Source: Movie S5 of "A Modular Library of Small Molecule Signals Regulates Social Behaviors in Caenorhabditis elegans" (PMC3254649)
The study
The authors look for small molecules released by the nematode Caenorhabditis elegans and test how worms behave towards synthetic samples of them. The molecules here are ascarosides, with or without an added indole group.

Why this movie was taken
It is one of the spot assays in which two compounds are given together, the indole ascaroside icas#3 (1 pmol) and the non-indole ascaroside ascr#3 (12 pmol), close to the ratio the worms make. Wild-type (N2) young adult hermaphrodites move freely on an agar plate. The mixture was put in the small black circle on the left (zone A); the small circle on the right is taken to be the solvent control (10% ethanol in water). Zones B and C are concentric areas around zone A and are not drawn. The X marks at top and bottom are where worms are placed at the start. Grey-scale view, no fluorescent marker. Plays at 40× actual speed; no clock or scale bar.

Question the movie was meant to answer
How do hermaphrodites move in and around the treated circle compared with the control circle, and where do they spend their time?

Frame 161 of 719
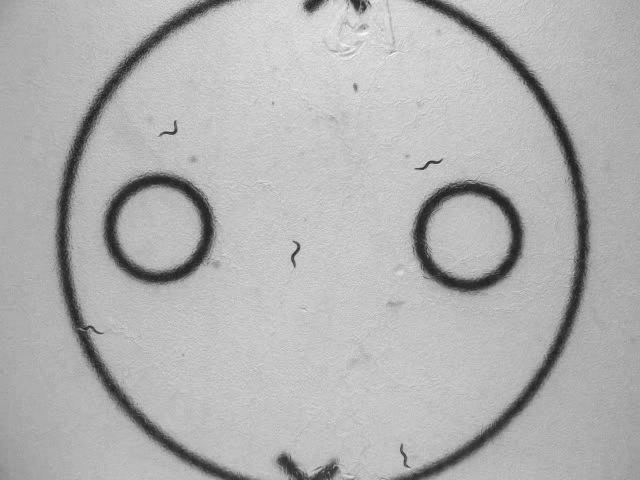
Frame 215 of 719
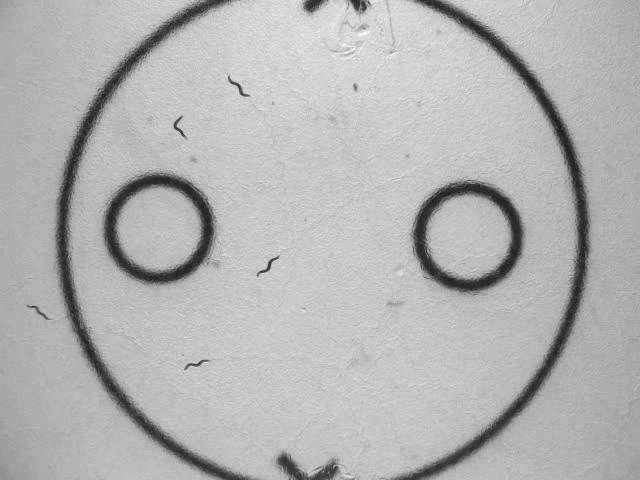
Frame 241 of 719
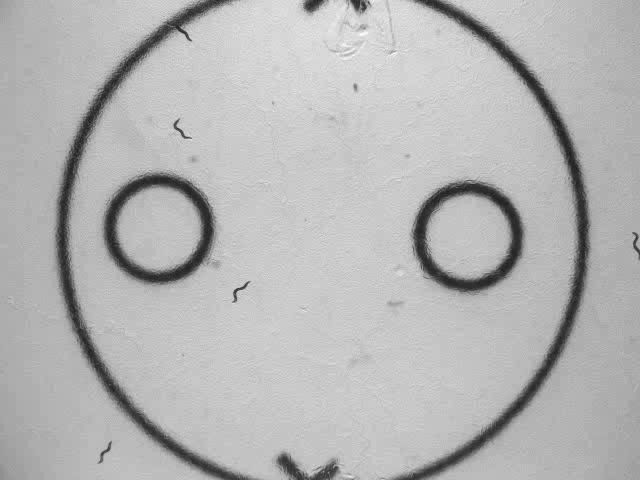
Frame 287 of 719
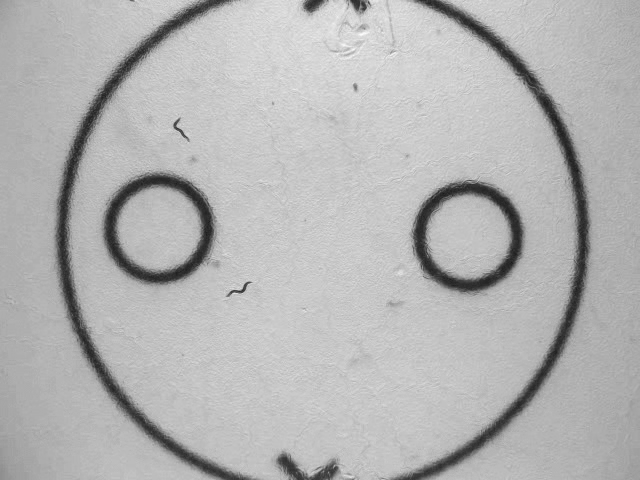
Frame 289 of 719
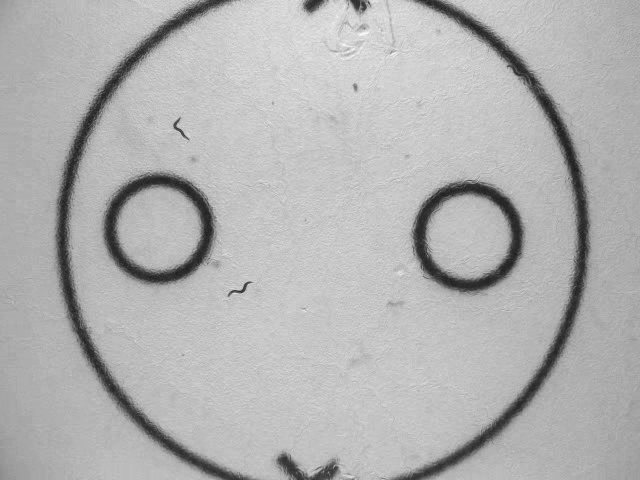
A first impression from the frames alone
Two freely crawling worms become long-term residents outside the treated circle and never enter it. Seen: the upper worm arrives by running and stays from about frame 161, nearly still from about 206. The lower worm arrives by running and stays from about 241. Both midbodies remain within roughly a body length of the same place to frame 719, about one and a half body lengths from the rim on different sides, and zone A stays empty in the sampled frames. Background knowledge: indole ascarosides can attract hermaphrodites, and ascr#3 can repel them. Inference: the two signals may act on separable behaviours, with icas#3 lowering locomotion at a distance while ascr#3 blocks entry. The mixture would then produce a retention zone around the source instead of cancelling out. Two animals cannot prove this.

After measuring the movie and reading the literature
Worms stall outside a mixed attractant-repellent spot
Two worms that ran up to a spot holding both an attractant and a repellent stopped just outside it and stayed until the end of the film, a behaviour the authors describe and measure themselves.

Hermaphrodites of C. elegans are drawn to the indole ascaroside icas#3 and repelled by ascr#3. Here both were placed in the left circle. The first reader noticed two worms that stopped outside that circle and never went in. The pixels bear this out. Both ran in at 3-5 px per frame, stopped at about frames 150 and 240, and then drifted at 0.14-0.29 px per frame to frame 719 (the upper one still at 0.61 until about 206), never straying more than 15 px, half a body length. They sat at nearly the same distance, 1.92 and 1.94 circle radii, on different sides, and kept changing posture. No worm was inside the treated circle in any of 360 decoded frames, while the same detector picked up a worm crossing the control circle.

What the movie cannot test comes first: there is no movie of ascr#3 alone, none with solvent in both circles, and no second plate of the mixture. The cause is therefore not shown by this film.

The counts are modest. Of three tracks that came within two radii, two stayed and one left. Of six within three radii, two stayed, two were slow but left, and two passed through. Three of four dwell sites lay in the surrounding ring, which covers 23% of the view; the fourth lay just outside it. Near the control circle there was no long stop, only one brief pause. Against the reading, a worm in Movie S1 was just as slow far from both circles, so slow spells also occur without a nearby source.

In three of three movies with icas#3 alone, worms occupied the treated circle (62-96% of frames) and not the inner control circle. That fits ascr#3 closing the centre, although the icas#3 dose was lower in those films.

The best explanation is repulsion in the concentrated middle and attraction or arrest where the blend has thinned out. Spontaneous dwelling on food is the main rival. That the two compounds control separate behaviours, one speed and the other entry, is not tested by anything here.

This is what the source paper says. Its text describes worms 'trapped' in zone B and cites this movie. Figure 6A plots zone A time near zero, zones B and C each about 175 s against about 40 s for solvent, and one worm entering treated zone A against 31 entering control. By the drawing in Figure 2A both residents lie in zone B. Longer stops on icas#3, and loss of the slowing without ASK, are plotted too.

Only a detail is left: the two residents hold a point instead of circling. Worms on icas#3 alone do the same inside the circle. The observation is sound, its main explanation is the authors' own, and it is not new.

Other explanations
1. Spontaneous dwelling on food. For: N2 on a lawn do dwell (established knowledge); one S1 worm was slow far from both circles for about 340 frames, though it drifted some 60 px rather than holding a point; one dwell here at 3.16 R. Against: 3 of 4 dwell sites lie in the treated ring, which is 23% of the view; solvent zones average about 40 s in Figure 6A. About 10% as the sole cause of the two stays.
2. Local surface feature or sick worms. For: a small speck lies near each worm. Against: both arrived running, kept changing posture, and stopped at the same radius on different sides. About 3%.
3. Repulsion alone, without attraction. Explains the empty zone A but not the stopping; no ascr#3-only movie to exclude it directly. About 2%.
4. The drawn ring as a barrier. Against: crossed on the control side and in S1-S3. Under 1%.
5. Repeated or frozen frames. No duplicates in a check, and other worms move meanwhile. Excluded.

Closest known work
PMC3254649 (source, opened): same movie, same behaviour, same explanation, pooled statistics. Left over: single-worm speed traces, and that the two retained worms hold a point rather than patrol the ring.
PMC3254651 (synopsis, opened): blend attracts at low and repels at high concentration; does not mention the ring.
PMC6719183 (review, passages opened): ascr#3 avoidance through ADL, icas#3 responses through ASK and AIA; no mixture-ring assay in those passages.
PMC5986272 (passages opened): icas#3 a favourable aggregation signal, simple ascarosides often negative; no such spatial assay in those passages.

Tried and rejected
Zone A occupancy in a check used spurious dark regions and missed a visible worm in the control circle; redone in a check. Tracks 0 and 16 were background artefacts that inflated the first distance table; excluded in checks. S2 tracks 0 (frames 1-91) and 5 in a check look like background ghosts and are not used. My earlier statement that every control-side pass was fast was too strong: 2 of 174 samples were slow. Dead or frozen worms rejected by posture change. Absolute time not given, because the frame rate is unknown. No p-value is claimed for dwell sites: the zone was chosen after seeing them and tracks may share animals.

